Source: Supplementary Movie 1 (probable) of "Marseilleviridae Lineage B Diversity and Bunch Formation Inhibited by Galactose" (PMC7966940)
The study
The authors isolate giant viruses of the family Marseilleviridae from Japanese waters, infect Acanthamoeba castellanii (Neff) cells with them, and test whether added monosaccharides affect how infected cells associate with each other.

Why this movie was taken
It is part of the kinetic image analysis of amoebae infected with hokutovirus (lineage B, MOI 1) in PY medium, which lacks glucose, with 500 mM of one monosaccharide added. Single-panel phase-contrast time-lapse in a 96-well plate; images are described as 45-s time-lapse. Red outlines are particles (single or aggregated cells) detected by the PKA3 software; blue lines are each particle's track over 12 min. Uneven grey shading and dark areas come from the phase-contrast light in the wells. One second of movie is stated to be 1 h. No printed clock or scale bar; the starting time after infection is not given.

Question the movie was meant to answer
How do the size, grouping and movement of infected amoebae change over time in medium with this added sugar?

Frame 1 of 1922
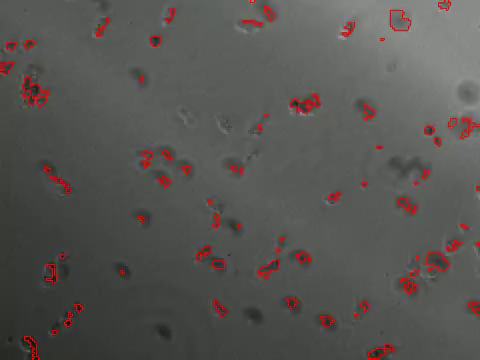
These are *Acanthamoeba castellanii* trophozoites, single-celled amoebae that normally crawl by actin-driven protrusion and feed by phagocytosis and macropinocytosis. From other work, marseilleviruses exploit that uptake to enter, then build a cytoplasmic virus factory. Infected amoebae eventually round up, loosen from the substrate and lyse, and with some giant viruses they gather into bunches, probably through altered surface adhesion. If that adhesion depends on sugar-binding proteins recognising glycans, a free monosaccharide could compete for the binding sites. But 500 mM sugar is also a strong osmotic load, which could shrink cells, slow the contractile vacuole and impair crawling, and it may serve as a carbon source, so reduced clustering alone would not prove competition.

At the start, the amoebae are mostly dispersed, as single cells, pairs and a few small, loose groups. Some are elongated, others compact, and several are blurred, probably lying at a different height. Contact in these groups does not yet demonstrate adhesion, since neighbours may simply have settled together. The software outlines often enclose only part of a cell or split one into pieces, so they are a poor measure of cell size here. No tracks have accumulated, so motility is unknown, and phase contrast cannot show which cells are infected.

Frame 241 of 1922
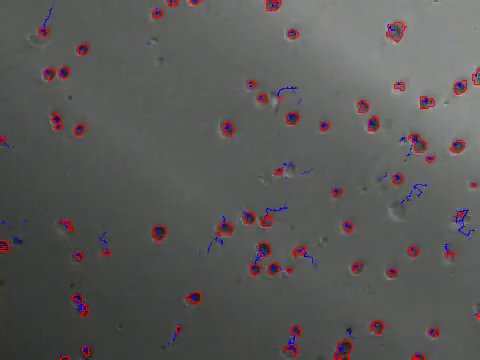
The amoebae first spread and crawl, then most round up and almost stop, which probably marks a loss of actin-driven protrusion and substrate grip. At 45 s per frame this interval spans about 3 h. For roughly the first 2 h, pale, irregular, flattened cells leave long, winding 12-min tracks. Within the next half hour or so, most become compact and their tracks shrink to spots, while a few keep wandering.

Early cytopathic change caused by the virus is a plausible reason. Sugar osmotic stress could contribute, but if the sugar was present from the start, hours of vigorous crawling argue against immediate osmotic paralysis. At MOI 1, about a third of cells should escape the first round of infection, so rounding alone does not identify infected cells.

The initial loose groups largely dispersed, suggesting weak contacts. Rounded cells remain mostly single or paired, but arrested crawling also limits encounters. Their outlines now fit better, making size readings more useful than at the start.

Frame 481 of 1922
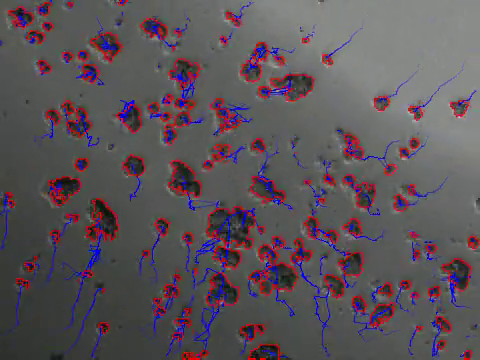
The amoebae now stick together: within about 3 h, scattered rounded cells become multicellular bunches, as hokutoviruses are known to induce (PMC6543897). For the first hour most stay single or paired. Then long, smooth tracks appear, and over the last 1.5 h small groups grow into dense clumps, the largest probably holding dozens of cells. More cells also enter the field, so recruitment probably matters more here than division.

Neighbours, whose directions were unrelated while they crawled, now travel along nearly parallel paths, and by the end cells from opposite sides converge toward the middle. Loosened, rounded amoebae carried by fluid flow would explain this and supply the encounters I expected arrested crawling to limit. But earlier tracking found a stronger shared direction in hokutovirus-infected wells than in uninfected or kyotovirus-infected ones, just before bunching, and its authors proposed a collective, perhaps signal-driven, response (PMC6988830). Flow is therefore favoured, not proven. Persistent clumps imply that contacts now hold, plausibly through virus-altered surface adhesion. The added sugar evidently does not abolish bunching, but partial inhibition needs the no-sugar comparison. Straight zigzags within clumps are probably tracking jumps between merged cells.

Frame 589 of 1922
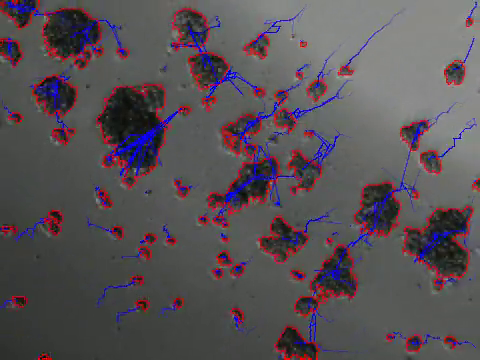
The bunches now grow mainly by joining each other: over about 80 minutes, many small clumps give way to fewer, much larger ones. Near the middle, two dense clumps approach, touch and become one compact mass, probably of well over a hundred cells. Its darkness suggests amoebae stacked several layers deep, so outlined area increasingly underestimates cell number.

Cells and clumps still drift inward from different sides on near-parallel paths, which supports passive transport. The merged masses stay together while drifting, strengthening the case for real cell–cell adhesion, and a larger sticky surface probably captures neighbours more readily. Several clumps have become rounded, perhaps because cells rearrange to maximise contacts.

Some amoebae remain single, especially where clumps are sparse. They may be uninfected, at an earlier infection stage, or simply short of encounters. Because clumps enter and leave the field, the changing particle count is not a pure measure of fusion.

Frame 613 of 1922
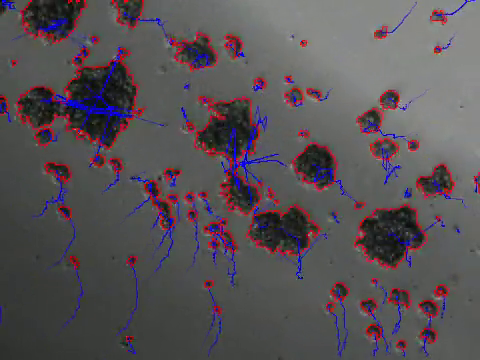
The clumps keep fusing, and within these 18 minutes they also remodel. Several small masses in the middle and below combine into fewer, lobed aggregates. The largest mass and the three-armed one beside it pull in their projections and become compact, and another clump becomes nearly round without an obvious merger. This strengthens the idea that contacts are sticky yet exchangeable: cells can slide past each other and trade free surface for cell–cell contact, as cohesive cell aggregates do elsewhere. Residual actin contractility may help, but adhesion alone could drive it, and some apparent shape change could come from clumps turning over.

Dispersed amoebae still stream in from opposite sides. Well-separated single cells below curve their tracks in the same sense, which fits a shifting shared current better than independent steering. Where this current brings small clumps together they join, though one clump brought against the largest mass has not visibly merged. Many amoebae remain single, so recruitment is unfinished.

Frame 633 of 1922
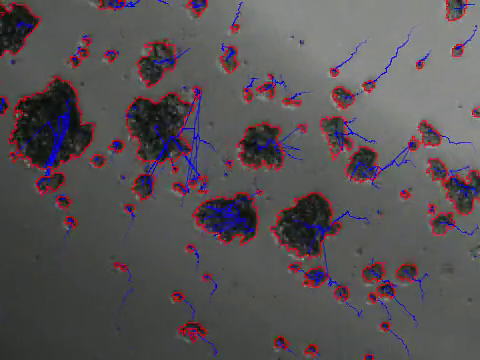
The clump that had only touched the largest mass now fuses with it: a notched pair becomes one nearly round mass in roughly 5 to 8 of these 15 minutes. The three-armed clump likewise takes in its neighbour below, first as an elongated body that then shortens, and the two-lobed clump absorbs a string of small groups at its side. Contact forms first and compaction follows within minutes, as expected if sticky amoebae exchange neighbours while staying bound.

Rounding is not one-way, however. The round clump near the middle becomes lobed without an obvious large merger, and the newly rounded mass regains a projection. Tumbling to expose another face, or deformation by flow, probably contributes, so I would give active contraction less weight than before.

Amoebae below now travel up and leftward while those above travel down and leftward, and large clumps also shift left. This shared change favours a shifting current over crawling. Many small groups remain unjoined.

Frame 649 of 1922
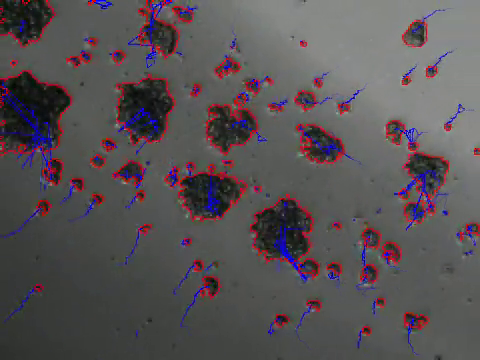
The clumps keep fusing over these 12 minutes. Right of centre, two neighbours join end to end within about 2 minutes, then shorten into an oval over roughly 6 more. Near the right edge, a loose group gathers into a compact mass, with a smaller clump left close below it. Fast contact followed by slower compaction again suggests sticky but exchangeable bonds. The round clump near the middle turns angular, rounder, then notched without a large merger, so tumbling or flow deformation remains likely.

Cells below swing from leftward to upward or rightward travel, while those above still come down and leftward, so convergence persists as the current turns. Not every amoeba is carried: several singles and tiny groups stay almost in place while large clumps drift past. They probably still grip the well floor or sit in slower fluid; they could be uninfected or less advanced, but phase contrast cannot tell. Some small clumps at lower right travel side by side without joining, so proximity alone does not ensure capture.

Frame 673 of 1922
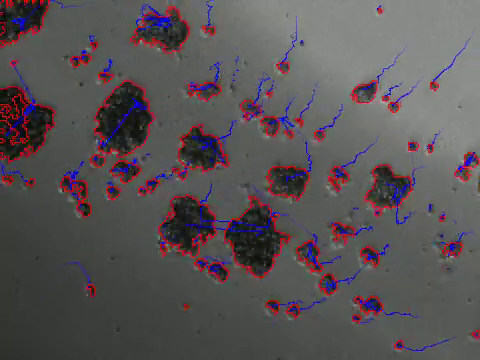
The amoebae meet repeatedly over these 18 minutes, but few large clumps fuse, so contact does not always become adhesion. The two big masses near the middle close their gap, and their outlines or tracks link at least twice, yet a narrow gap remains at the end. The small clump beside the right-hand mass also stays separate, and the one I described below the compact clump near the right edge drifts away from it. Perhaps too few bonds form before the flow separates them, the facing cells are less sticky, or the clumps lie at different heights and never truly touch.

Individual clumps hold together while changing shape: the notched one opens into a crescent, then closes up within about 10 minutes, consistent with neighbour exchange or tumbling.

Cells below turn from upward to mostly leftward travel, and a lone amoeba at lower left curves downward, while cells above still descend. The current has turned again, probably weakening convergence from below.

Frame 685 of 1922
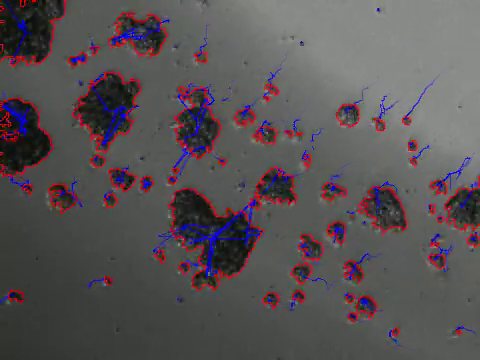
The two large middle masses now fuse, so their earlier failure was probably a delay rather than a lack of stickiness; this weakens my suggestion that their facing cells adhered poorly. A narrow gap persists for about 3 minutes, then a broad cellular bridge appears within the next 1.5. Deep notches remain about 4.5 minutes later, again showing capture ahead of compaction. Probably many bonds form quickly once the surfaces meet, whereas cells must exchange neighbours to round the mass.

Smaller groups join too. A pair below attaches to the fused mass, a chain at left gathers into a compact clump, and the clump above moves upward to meet a descending group, leaving a narrow neck. Three nearby tiny particles stay outside it, so recruitment is incomplete.

Below, several amoebae turn from leftward toward upward or rightward travel, while those above still come down and leftward. The current has probably turned again, renewing the convergence that brings clumps together.

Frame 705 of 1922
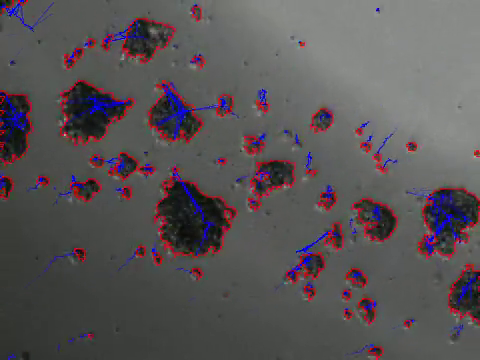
The newly fused middle mass now compacts, which supports contact first and neighbour exchange after. Its deep notch fills within about 5 minutes and its attached lower pair merges into the outline by about 7; the mass then rounds more slowly over the remaining 8. The clump above likewise takes in the group at its narrow neck within about 5 minutes. Bound amoebae probably slide into the concavities, where they gain the most cell–cell contact, though tumbling could hide part of a notch.

Capture is not always lasting. A small group right of that upper clump links with it, then sits apart at the end, and a string at lower right connects and partly separates. Young contacts perhaps hold by few bonds that flow can break, or they only overlapped in projection.

Amoebae at lower left now travel steadily up and rightward while those at upper right still descend leftward, so opposing streams keep supplying cells. The clump near the right edge moves inward and gathers small groups beneath it.

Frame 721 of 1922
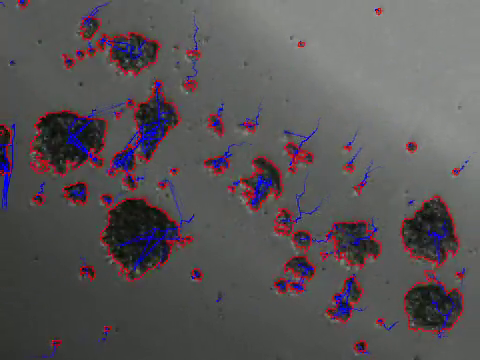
The clumps keep capturing neighbours over these 12 minutes, but not every amoeba they touch stays bound. The left mass drifts off the cell at its pointed tip, which remains almost exactly where it was, and the largest mass likewise leaves behind the cell on its upper edge. These amoebae probably grip the well floor, or lay beneath the mass without sticking. So some "pulled-in projections" I attributed to compaction may have been cells left behind.

Elsewhere capture succeeds. The clump near the right edge absorbs the groups beneath it within about 6 minutes. Small groups at lower right gather into an elongated aggregate, and a small clump reaches the lower flank of the upper middle mass. That mass lengthens, and the central clump opens into a crescent, so flow or tumbling still competes with rounding.

Cells above continue descending leftward, while an amoeba at lower left turns downward, suggesting the current has shifted again. The mass entering from the right edge settles near its neighbour without fusing.

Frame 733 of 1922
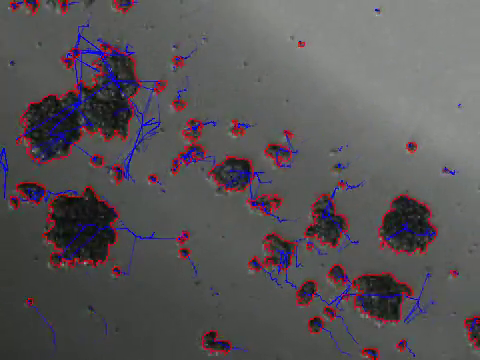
Three large clumps join in about 9 minutes. The upper middle mass absorbs the small clump on its flank within 3 minutes, swings leftward, and by 4.5 minutes reaches the left mass at narrow tips while nearly meeting the clump descending from above. By the end broad bridges link all three. Deep notches remain, so adhesion again runs ahead of compaction; the swing probably brought sticky surfaces together.

The masses also shed cells as they drift. Amoebae at the left mass's lower right corner, the upper middle mass's tip and the largest mass's right side barely move while their clumps travel left, strengthening the idea that some still grip the floor.

At lower right, the elongated aggregate I described splits within 4.5 minutes and its halves stay apart, so it was a weak contact or overlap. The central crescent closes into an oval. Amoebae at lower left now move up and left, while those above go left and down, so the shared drift has become more leftward.

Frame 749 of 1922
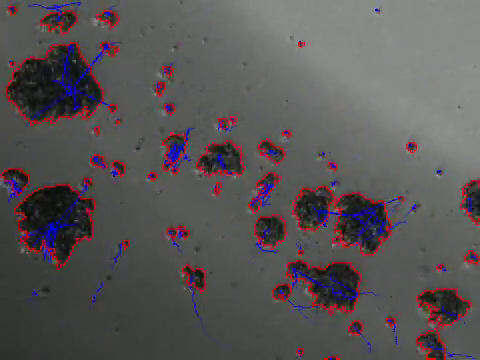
The three joined masses become one cohesive aggregate over these 12 minutes. Their bridges widen within about 2 minutes, the lower notch is nearly gone by 8, and only a shallow shoulder remains on top. This repeats fast capture followed by slower neighbour exchange, now among three masses of many cells each.

As it moves up and left, several single amoebae are exposed behind it, while nearby singles and the cell at the largest mass's upper tip hardly move. Some amoebae therefore probably still grip the floor and were overlapped by, or lost from, the moving masses.

At lower right, a large clump absorbs one small neighbour within about 6 minutes and attaches another by the end. A loose cluster near the middle rounds up, while the central oval becomes notched and the largest mass grows a pointed lower lobe, probably by flow or tumbling.

Two clumps right of centre close almost to contact without fusing. Amoebae below travel upward, some turning rightward at lower left, so the current has probably shifted again.

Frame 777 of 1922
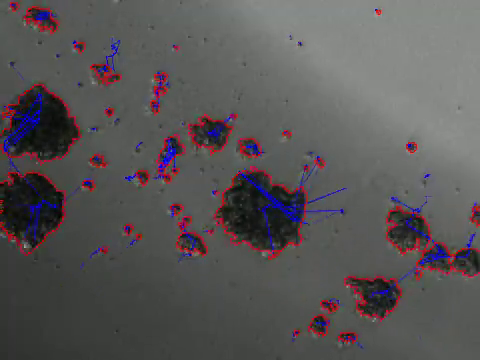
Four large clumps right of centre become one compact aggregate in about 21 minutes, so the pair that earlier came close without fusing was delayed, not unable to stick. That pair first drifts apart, then the round clump below attaches to its left member while the lower mass moves up and bridges to its right member. All are joined about 12 minutes in, with deep notches and a small internal gap. The gap closes and the notches shrink over the last 9 minutes, as expected if bound amoebae trade free surface for cell–cell contact.

The drifting mass leaves a nearly stationary amoeba behind its right side, again suggesting that some cells still grip the floor and are only overlapped by passing clumps.

At lower right, two clumps merge within about 7 minutes, but the product later turns notched and pointed, probably by tumbling or flow. Small groups above still descend while those below rise, so convergence persists. The two huge left-hand masses approach each other but remain separate.

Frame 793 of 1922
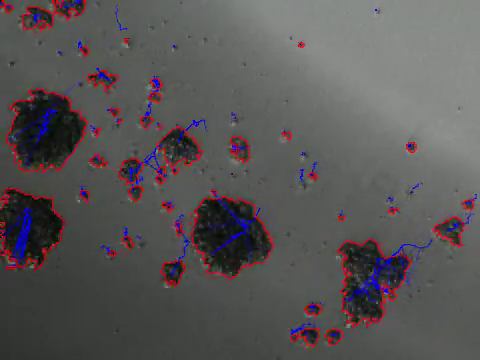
Four more clumps at lower right join into one aggregate within these 12 minutes. The two neighbours nearest the right edge and the clump above them already touch at the outset and form one bent chain by about 3 minutes; the clump below reaches it from about 6, and by the end one broad but still notched mass encloses all four. Capture again precedes compaction. The four-clump aggregate from the previous interval shows the later stage: its side notch fills within about 6 minutes, so its bound amoebae probably slide into the hollow where they gain most contact.

The elongated group left of centre travels down and left, while two small particles beneath it stay in place, consistent with some amoebae gripping the floor or lying in slower fluid. The amoeba left behind by the big central mass also barely moves.

Amoebae at lower left turn from upward to downward travel, so the flow from below has weakened and drift is now largely shared. Accordingly, the two huge left-hand masses remain separate.

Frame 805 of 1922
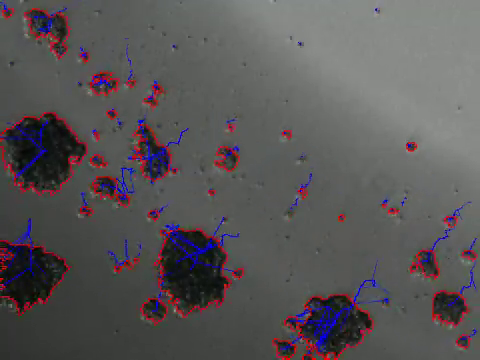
The four-clump aggregate at lower right finishes compacting while its neighbours are still being captured. It keeps a deep side notch at 3 minutes and is still lobed at 6, but is broadly rounded by 9, so bound amoebae again seem to gain cell–cell contact by moving into concavities, although tumbling could contribute. As it drifts down and left, it reaches the small clumps below and takes them onto its flank. At upper left, two clumps join by 3 minutes but keep a notch.

The masses also leave cells behind. The amoeba on the central mass's upper edge is free by 3 minutes and barely moves, another appears on that mass's right side, and one lies behind the lower-right aggregate. These cells probably grip the floor and were only overlapped.

Nearly all mobile groups now travel downward, many also leftward, so drift is shared rather than convergent. It is uneven, however: the lower of the two huge left-hand masses descends faster, widening their gap and making fusion less likely for now.

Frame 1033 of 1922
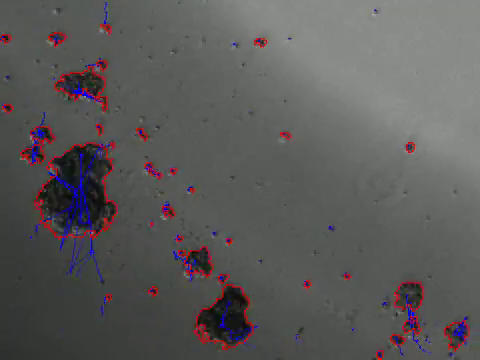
The infected amoebae stay clumped while a reversing current carries the masses out of view and back over these 2 h 51 min. For roughly the first 1.5 h drift runs mainly downward, and by then few large clumps remain; later, masses enter from below and travel upward. The thinner middle stage therefore reflects export, not dissociation or lysis. The medium clump left of centre takes in neighbours, becomes lobed, then rounds up over about an hour. In the last half hour a much larger mass rises into it; the two are now broadly joined with a notch, so adhesion still works late in the experiment.

Two isolated particles, probably single amoebae, toward the right barely move throughout, the strongest sign yet of cells gripping the floor. This weakens my idea that such cells are uninfected, as healthy trophozoites should crawl. They may be infected and arrested, or encysting, which hyperosmotic sugar can promote in *Acanthamoeba*; phase contrast here cannot decide.

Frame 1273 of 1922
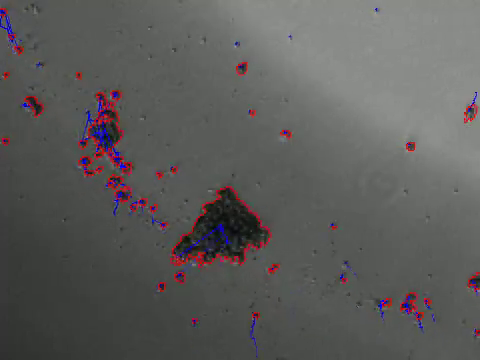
The amoebae still bind one another over these 3 h, but few large masses remain in view to do so. The notched left mass compacts within about 30 minutes, then drifts out at the left edge over the next 1.5 h, so its loss is export again, not dissociation. The lower middle mass rises and takes in the medium clump above it within the first half hour. It then stays near the same place for 2 h, until another mass arrives from below with a small clump between them; all three form one triangular aggregate in the last half hour.

Small groups line up along a diagonal band that also holds the large masses, probably where currents converge and stall. Rounding is less persistent now: the middle mass turns lobed, elongated, then rounder, and the upper-left clump ends ringed by small groups. Flow could deform them, or ageing infected cells may adhere or contract less. I see no clear lysis, though clump interiors are unreadable. The two isolated amoebae at right still hold their places.

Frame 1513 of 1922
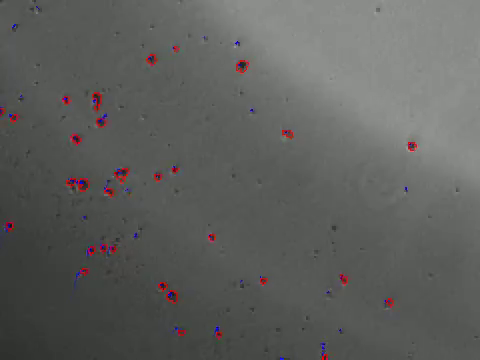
The large clumps leave the field intact over these 3 h, so the sparse final view again reflects export rather than dissociation. The triangular mass first rises for about 30 minutes, then travels down and left, becoming blockier, and exits at the left edge during the last 1.5 h. The upper-left clump consolidates within the first hour, apparently taking in some of its ringing groups, then exits too. This weakens my suggestion that ageing cells adhere or contract less. The two masses come close near the edge but do not visibly fuse.

Other amoebae resist capture. One below the large mass stays put while the mass presses against it for roughly half an hour and leaves without it; several groups around the upper clump are likewise left behind. The remaining population is thus probably enriched for floor-gripping cells, so short final tracks need not mean the current stopped. Fine specks appear where the mass passed, perhaps shed cells or lysis debris, but individual lysis is not visible.

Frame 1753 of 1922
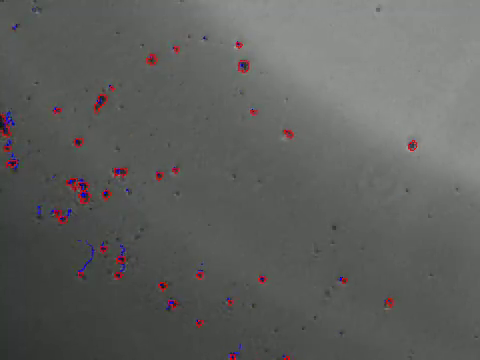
The amoebae that still hold their places dominate this sparse view, but adhesion persists over these 3 h. A paired group at left keeps its position and, between about 1 and 2 h, acquires a small clump arriving from the left. The three remain together for roughly the last hour, keeping a lobed outline. An apparently floor-held group can therefore capture drifting cells, not only be passed over. Capture remains selective: just above, another small clump touches a stationary particle at about half an hour but is separate again within the next half hour.

Drifting groups first travel up and right, then rightward, and finally downward at lower left, while most neighbours barely move. This supports my view that short tracks reflect grip or slower fluid near the floor rather than still medium. A larger mass only edges in and out at the left, so large aggregates do not rebuild here. The settled cells neither visibly resume crawling nor clearly lyse, consistent with infection arrest or encystment.

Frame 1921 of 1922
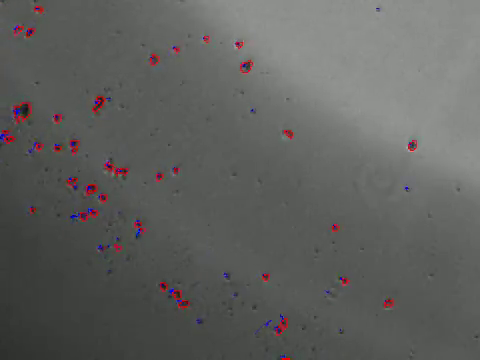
The amoebae go on capturing and losing one another over these 2 h, with no sign of renewed crawling. The three-part group I described as holding together comes apart: its left member is separate within about 40 minutes and stays put. By about 50 minutes the upper of the other two breaks away and drifts up and rightward, while the lower one links with a small neighbour on its other side. The departing clump then slows near the floor-held pair just above and by about 1 h 45 min has joined it. The same cells thus leave one group and bind another, so they remain sticky although that earlier contact was reversible. At the left edge a larger irregular mass drifts in and appears compact at the end.

Stickiness thus persists late, but small contacts probably hold by few bonds and flow can undo them. Scattered singles to the right, including the long-stationary amoeba, barely move and do not clearly lyse, so infection arrest and encystment remain possible. The added sugar clearly permits bunching; whether it weakens or delays it requires the no-sugar control.

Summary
*Acanthamoeba* normally grips and crawls with actin. Hokutoviruses are known to make infected cells gather into bunches that include uninfected cells (PMC6543897). Times run from the movie's start, since time after infection is unknown. For about 2 h the amoebae crawled as flattened, mostly scattered cells; by 3 h most had rounded and nearly stopped, probably through infection-related loss of grip. From about 4.5 h the cells stuck together, and by 6 h dense clumps had formed. Between 6 and 10 h, clumps fused into very large masses. Shifting currents probably supplied the encounters: neighbours moved in parallel, and large clumps drifted faster than single cells. An active, infection-induced shared movement has also been proposed (PMC6988830). Sticky surfaces held the cells, and neighbour exchange probably compacted joined masses over minutes. Some contacts broke, and some cells stayed behind on the floor. From 10 to 19 h, drift carried the large masses out of view and partly back, with fusion still occurring. By 24 h mostly near-stationary singles and small groups remained, with neither renewed crawling nor clear lysis.

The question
The movie answers this partly. Infected amoebae go from dispersed crawlers (frame 1) to arrested, rounded cells (241), then clumps (481) and very large aggregates (589–805), with movement changing from self-driven crawling to probably passive drift. Size and grouping rise strongly, so this sugar, probably glucose, does not abolish bunching. In the companion movie, probably galactose, cells stop crawling at the same time, but clumps stay smaller and looser: between 6 and 12 h the largest outlines there cover about 11–19 rounded-cell areas, against 34–59 here. Large clumps gather there only late. This fits delayed bunching with galactose, but it is one field each. The later fall here (1033–1921) is mainly export from view, not dispersal. Outlines fit poorly at first, stacked cells hide cell number, and tracks jump between merged cells. Whether this sugar itself alters bunching needs no-sugar, osmotic and uninfected controls.

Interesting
1. Joined clumps behave like a slow, cohesive fluid: bridges form within minutes, then notches fill over about 5–15 minutes. Bonds may be strong overall but exchangeable. Moderately sure, because tumbling can mimic rounding. Test: mix two fluorescently labelled populations, image in three dimensions, and inhibit actin.

2. Some amoebae stay put while clumps drift past; one at right holds its place from frame 721 to 1921, about 15 h. They could be infected and arrested, or encysting, since strong glucose solutions are used to trigger encystment (PMC11873398). Sure of the immobility, unsure of the cause. Test: stain for viral DNA or capsid and for cyst-wall cellulose, with an osmotic control.

3. Crawling stops about 2 h before bunching, so loss of motility and gain of adhesion may be separate infection steps. Tupanvirus shows the same order, with rounding at about 4 h and bunches at about 6 h after infection (PMC6336878). The order is clear; the causal separation is a guess, because bunching also needs encounters. Test: time viral gene expression against adhesion under controlled mixing, with inactivated virus and lectin or glycan blocking.

